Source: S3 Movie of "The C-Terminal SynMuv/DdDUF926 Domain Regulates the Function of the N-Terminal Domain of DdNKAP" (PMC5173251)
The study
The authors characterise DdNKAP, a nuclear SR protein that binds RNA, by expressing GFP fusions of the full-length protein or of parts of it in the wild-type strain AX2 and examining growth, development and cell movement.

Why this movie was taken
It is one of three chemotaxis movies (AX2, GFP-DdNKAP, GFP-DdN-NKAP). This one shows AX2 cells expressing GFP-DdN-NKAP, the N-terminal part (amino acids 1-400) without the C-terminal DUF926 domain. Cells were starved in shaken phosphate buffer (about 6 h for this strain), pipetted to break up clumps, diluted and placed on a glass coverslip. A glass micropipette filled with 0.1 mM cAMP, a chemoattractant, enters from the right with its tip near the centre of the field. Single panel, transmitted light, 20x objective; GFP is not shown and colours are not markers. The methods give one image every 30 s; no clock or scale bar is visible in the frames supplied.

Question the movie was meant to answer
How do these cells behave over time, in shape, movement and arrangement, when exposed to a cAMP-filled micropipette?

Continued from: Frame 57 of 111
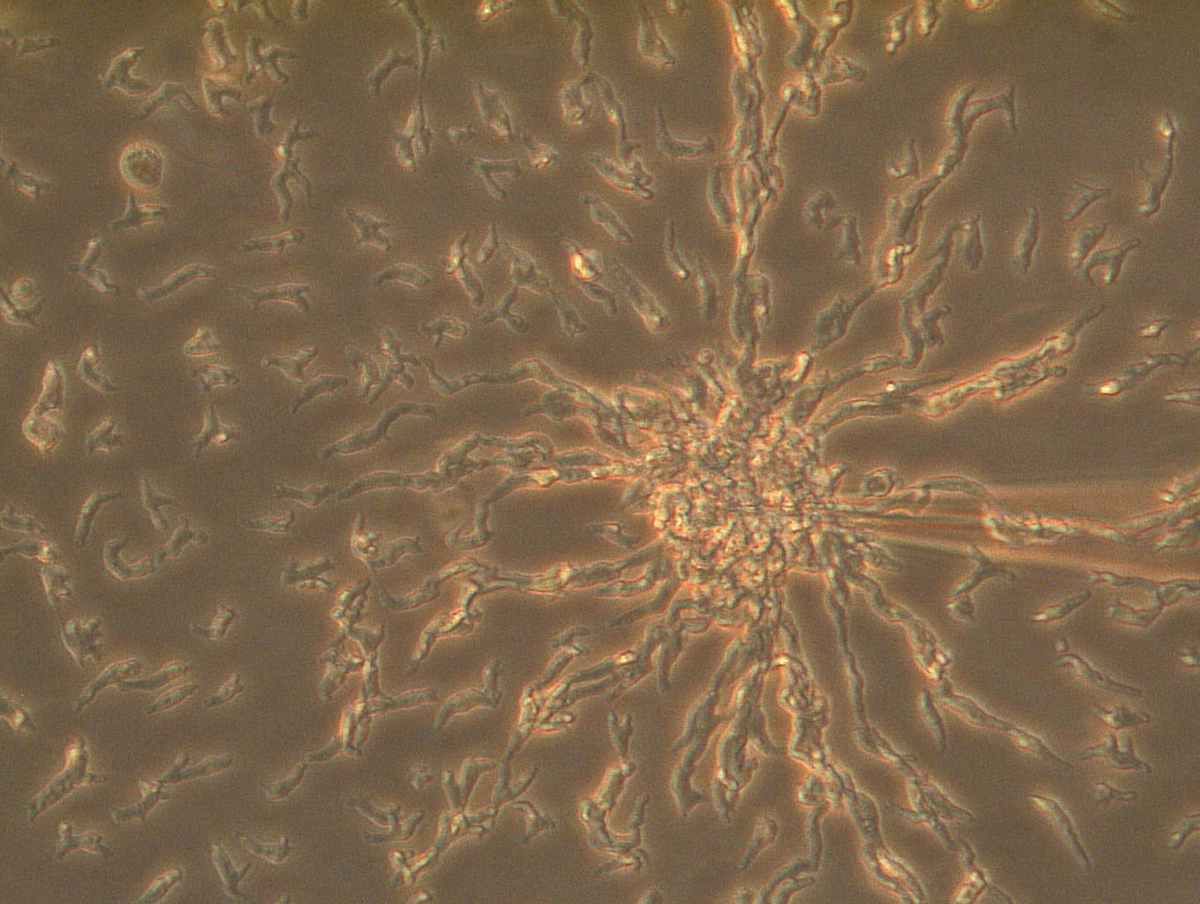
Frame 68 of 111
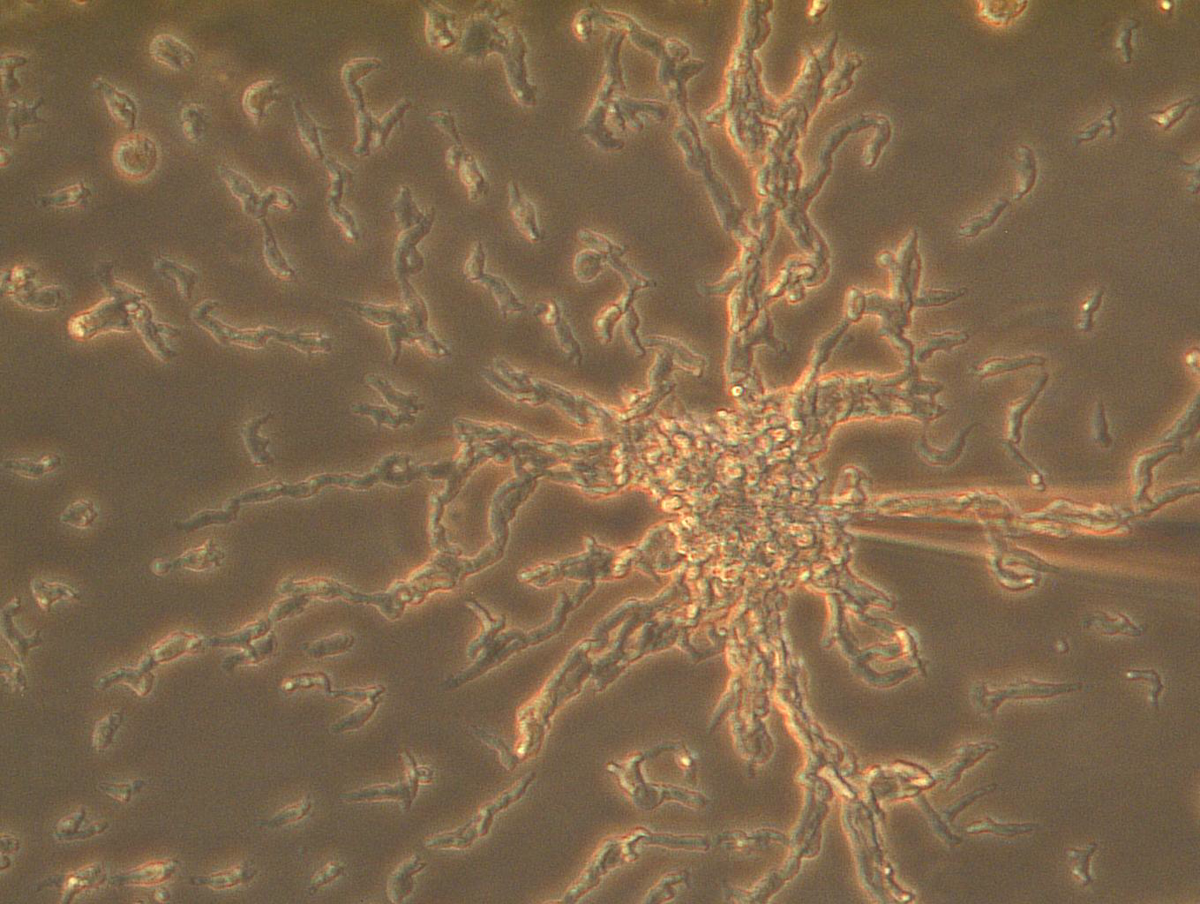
The streams are now emptying into the mound and merging with one another, so the aggregate is fed by fewer, thicker, branched paths. Over about five and a half minutes, the long stream just above the shaft shortens into a broad stub, and its neighbours cross-link. Side files join the stream from above at V-shaped junctions, and those below gather into a forked trunk. Joining a nearby stream rather than heading straight for the tip strengthens the case for cell-made cAMP plus adhesion. The mound barely widens despite these arrivals, so its now rounder cells are probably packing tighter or piling upward.

Midway, the cells outside the mound slow down together: their inward crawling falls to about half for some two minutes, then recovers. Many cells on the open side look compact and star-shaped soon after, then elongate and link into long files, two of which reach the streams feeding the mound. A shared pause is hard to get from a steady pipette and could reflect a passing cAMP wave, which might also round up the mound's cells, but one such cycle proves no rhythm. The shaft side is thinning out as its supply of cells is drawn in; the large rounded cell remains unresponsive.

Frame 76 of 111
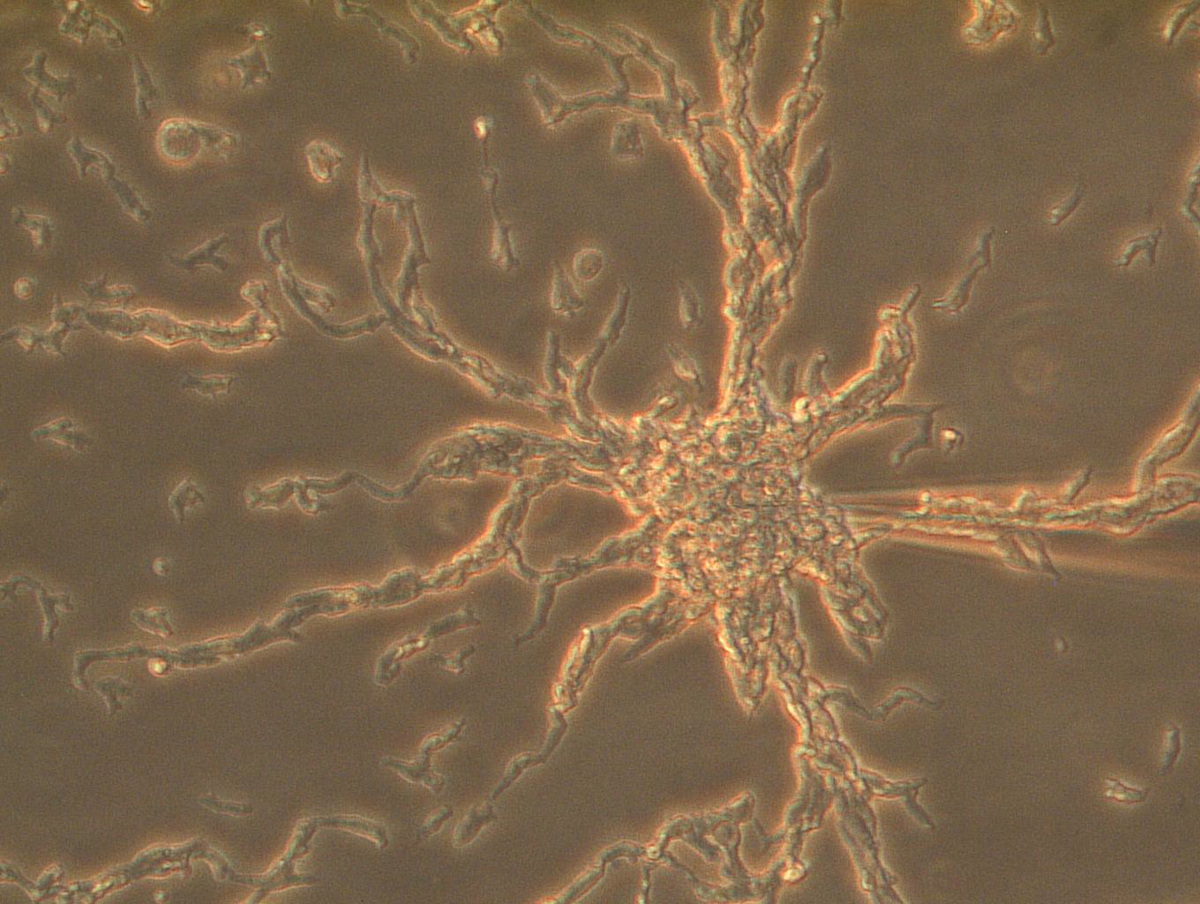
The aggregate is drawing the outer open-side cells into its stream network, as the files seen forming earlier join end to end. Over about four minutes, several of them link into one long branched stream reaching the mound, and a file from farther out joins its side. That junction then breaks as the front moves inward, leaving the outer file intact, so adhesion links these cells without locking them together. More distant cells also assemble into long files, extending recruitment beyond the earlier unaligned zone, probably through cAMP relay. Inward crawling slows again and then picks up near the end, about five minutes after the first shared pause, which makes a repeating cAMP signal more likely; in other work, populations oscillate every 5-6 min (PMC3547869).

Nearer the mound, loops and branches collapse into short, thick stubs as their cells enter or pack together, and cells along the shaft form a nearly continuous file. The mound still does not widen; its individual cells become harder to tell apart, which fits tighter packing or piling, though focus could contribute.

The large rounded cell shifts for the first time, but only as an elongated cell contacts it and without elongating itself, so it was probably dragged or pushed.

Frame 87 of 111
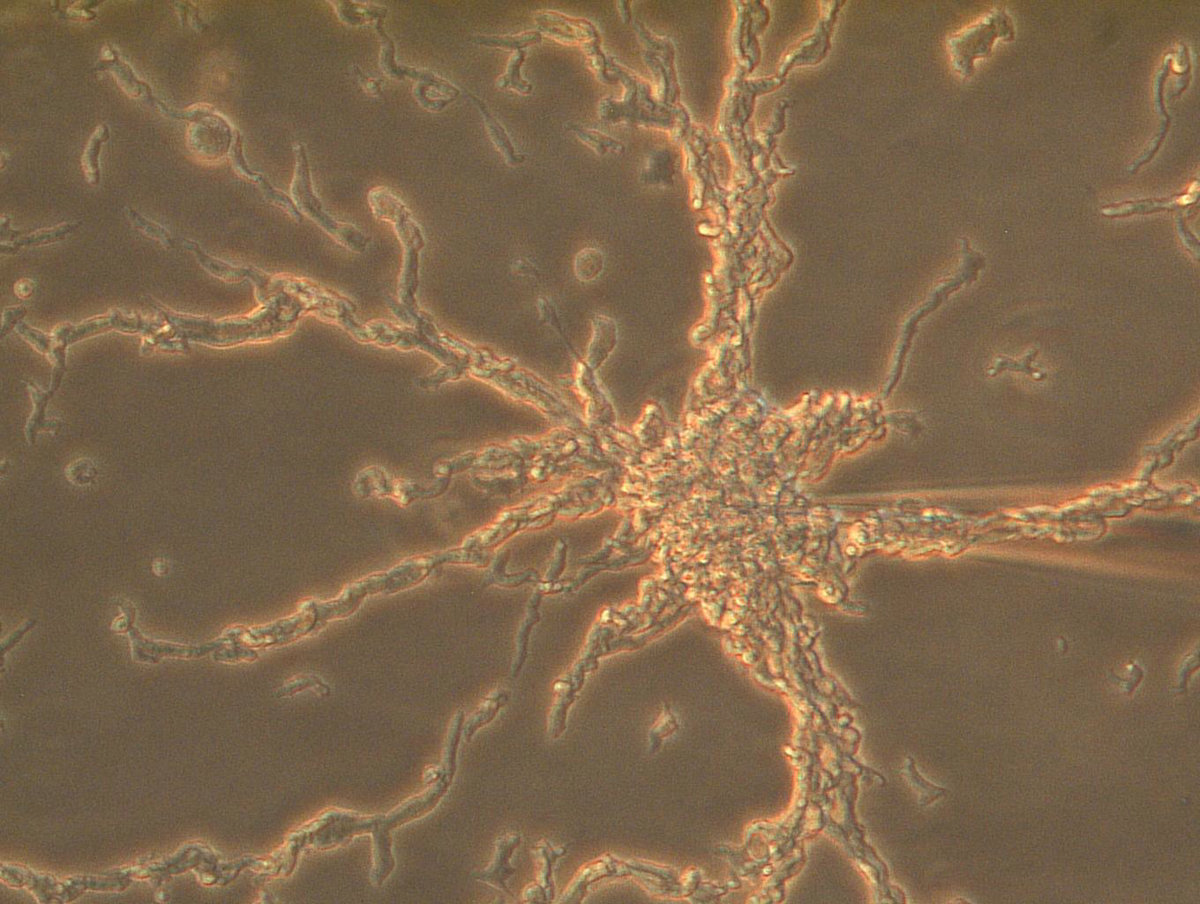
The aggregate is completing its capture of the open side, as outer files become continuous streams into the network. Over about five and a half minutes, the outer file that had broken contact rejoins the long branched stream within the first minutes and now forms its main feeder, so the break was only temporary. Farther below, a long stream's front crawls inward as a thin, partly interrupted file and reaches the branches beside the mound. These cells arrive in single file with thicker masses behind, as expected if leaders steer and followers track their cAMP while adhering.

Near the mound, cells close the loops and stubs: the looped branch collapses to one arm, the pointed stub merges with the trunk below, and the stub above the shaft shortens into a blunt lobe that recruits a thin file. The mound hardly widens, still consistent with packing or piling.

The large rounded cell now sits within a passing file, yet stays round and makes little net progress, so neighbour contact alone evidently does not restore polarity.

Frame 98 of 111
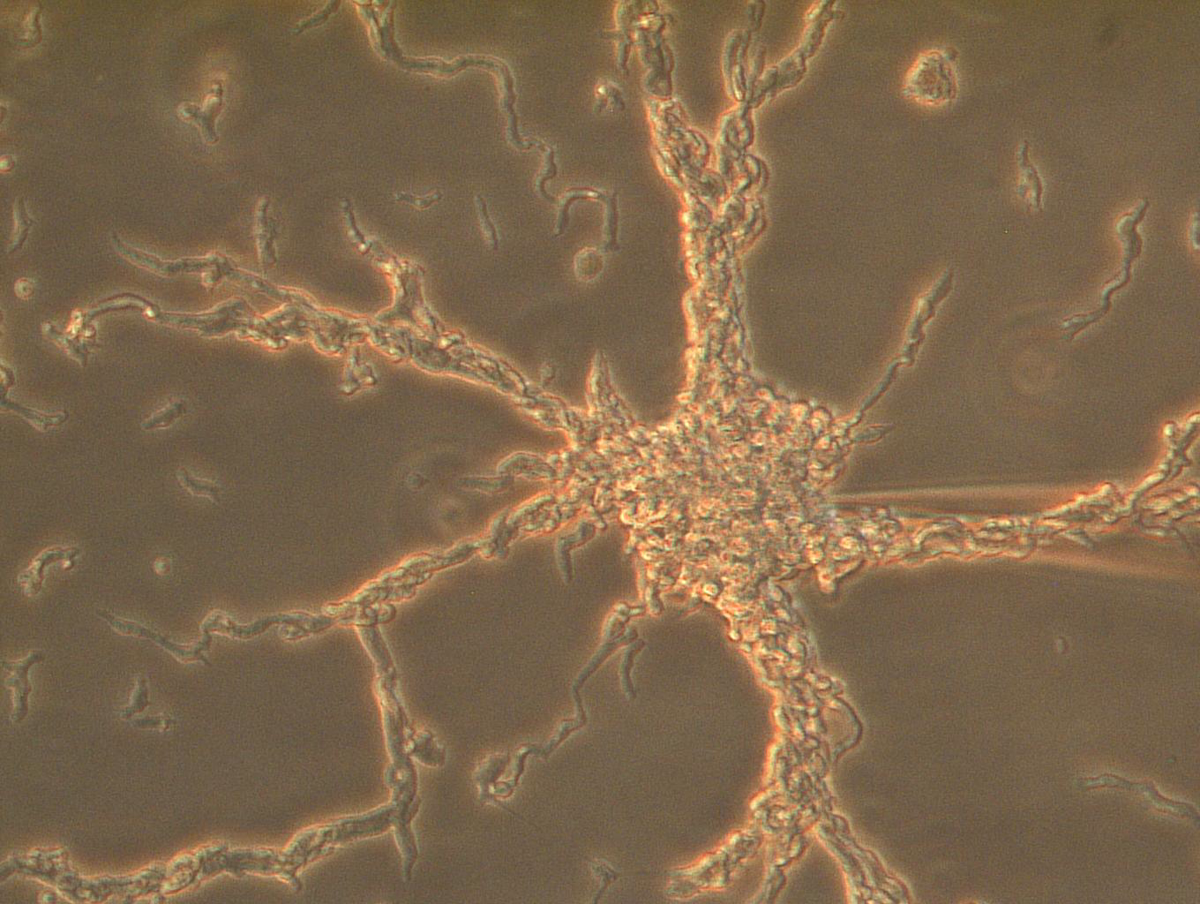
The cells are steering by their neighbours as well as by the mound. Over about five and a half minutes, the long lower stream loses its thin link to the branches beside the mound. Its remaining front retracts, then turns sideways and joins the flank of the neighbouring stream, where the bridge thickens. That detour is hard to explain by the pipette's gradient alone, so cAMP released by the nearer stream is the likely guide, with adhesion securing the junction.

Elsewhere, the blunt lobe above the shaft sinks into the mound, and the two arms above zip together into a thicker trunk. A file hooks onto the rear of the shrinking stub below. The shaft stream breaks briefly and closes again.

The large rounded cell changes at last. The file around it joins an upper side branch and then breaks in front of it, while over the first minute or two the cell flattens into a thin disc with a ruffled edge and shifts a little alongside an elongated neighbour. It was therefore probably alive and poorly attached rather than dead, though it never elongates; it is lost from view in the last minute.

Supply from the open side is waning: the upper stream's tail has drawn in from the field's edge, leaving scattered cells behind.

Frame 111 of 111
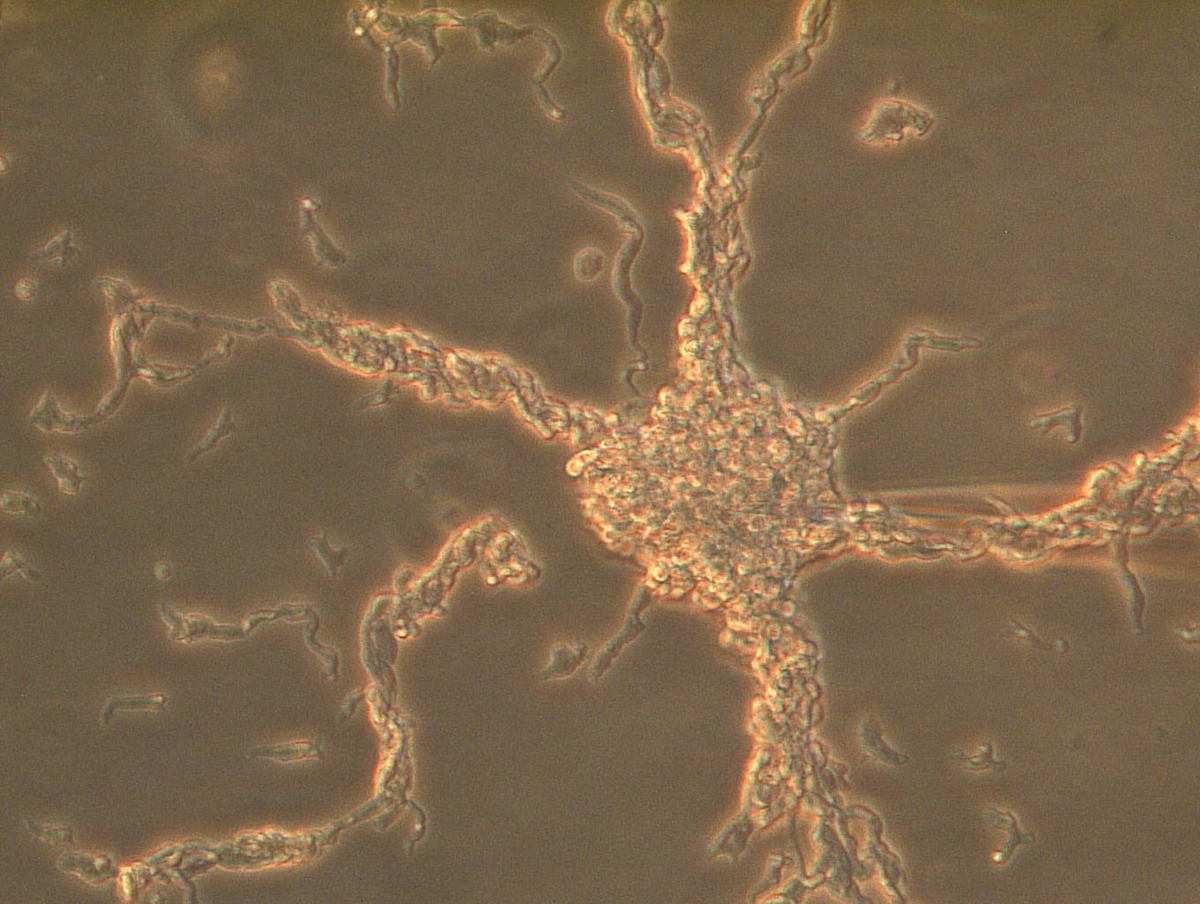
The aggregate keeps drawing its streams in, but their links remain fragile. Over about six and a half minutes, the stream carrying the rerouted lower file thins at its neck and breaks just outside the mound. Its leading cells probably entered faster than followers could close the gap. The severed front thickens into a blunt, bent lobe and has not reconnected, while a side file behind it also separates. Its cells thus stay adherent without the mound.

Elsewhere, the upper open-side stream absorbs its side branch and thickens, and a thin file from above reaches the mound. Another joins the shaft stream's flank, so recruitment continues, probably through cAMP relay. The spike sinks into the mound, which becomes smoother without clearly widening; no organised tip or slug appears. A rounded cell stays put as the thin file passes.

Overall, cells expressing the truncated protein can polarise, steer, stream and aggregate, though rates and robustness need comparison with AX2.

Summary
Starved Dictyostelium amoebae aggregate by polarising, climbing cAMP gradients, relaying cAMP and adhering head to tail; the pipette here supplies an artificial peak. Times assume one image every 30 s. At the start, cells expressing the truncated protein were scattered, mixed in shape and unaligned. By about 7 min some followed one another in files, and by 12 min files converged on the tip from several sides. The first cell reached the mouth by about 13.5 min (frame 28), and preformed groups fused into an aggregate there by 17.5 min. A rival aggregate dispersed as files and elongated cells formed a radial pattern around the mound (20-22 min, frames 41-45). From 28 to 37.5 min (frames 57-76), streams thickened, merged and emptied into the mound, while recruitment spread to the far open side; the crawling cells slowed and recovered together twice. Later, streams rerouted, zipped together or broke. At 55 min (frame 111) the mound was still fed by thick streams, with no visible tip or slug.

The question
The movie answers the descriptive question clearly for most cells. They change from compact, star-shaped or randomly oriented elongated cells (frame 1) to files directed at the pipette (frames 25-30), then a radial aggregate (frames 41-45), then a compact mound fed by branched streams (frames 57-111). Thus polarity, steering and streaming persist in cells expressing the N-terminal part. The response is uneven: distant open-side cells align late, and a few rounded cells hardly move. Whether the truncation alters behaviour is not settled. In the companion movies AX2 and GFP-DdNKAP cells also gather at the tip, AX2 earlier (by frame 15) and with few long streams, GFP-DdNKAP with clear streams; but both fields hold visibly fewer cells, which alone could change streaming and arrival. Cells were not tracked individually, and expression is not visible. Endogenous DdNKAP is presumably still present.

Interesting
1. A severed stream had not rejoined the nearby mound when the movie ended, some two minutes later. Its front became a blunt lobe bent away from the mound (frame 111), while earlier breaks healed within a minute or two (frames 75-77, and the shaft stream after frame 89). Its cells may have been following a local cAMP source or held back by adhesion, or may simply have needed longer. The break is certain, the cause a guess. A longer recording, a cAMP sensor, or moving the pipette to the lobe would test this.

2. The cells slowed and restarted together. Outside the mound, inward crawling fell to about half in frames 61-64, recovered by 66-68, and dipped again near frames 73 and 82, roughly every 5 min, close to the 5-6 min oscillations of other Dictyostelium populations (PMC3547869). Distant cells looked compact and star-shaped around the first pause, then elongated into files. A similar rhythm of about 4.5 min appears in the GFP-DdNKAP movie, so it is not special to the truncation. Confidence in the rhythm is moderate, as later dips are shallow; cAMP waves as the cause are a guess. A cAMP sensor plus shape tracking at shorter intervals, with and without relay-defective cells, would test it.

3. A few rounded cells stayed nearly stationary while neighbours streamed past (the large one until contact shifted it at about frame 73, another still in place in frame 111). The large one flattened and spread beside a passing file (frames 89-96), which points to weak attachment rather than death, but it never elongated. The reason remains unknown. Viability dye, GFP level and a cAMP-receptor or PI3K reporter, compared with AX2, would separate poor attachment from developmental unresponsiveness.

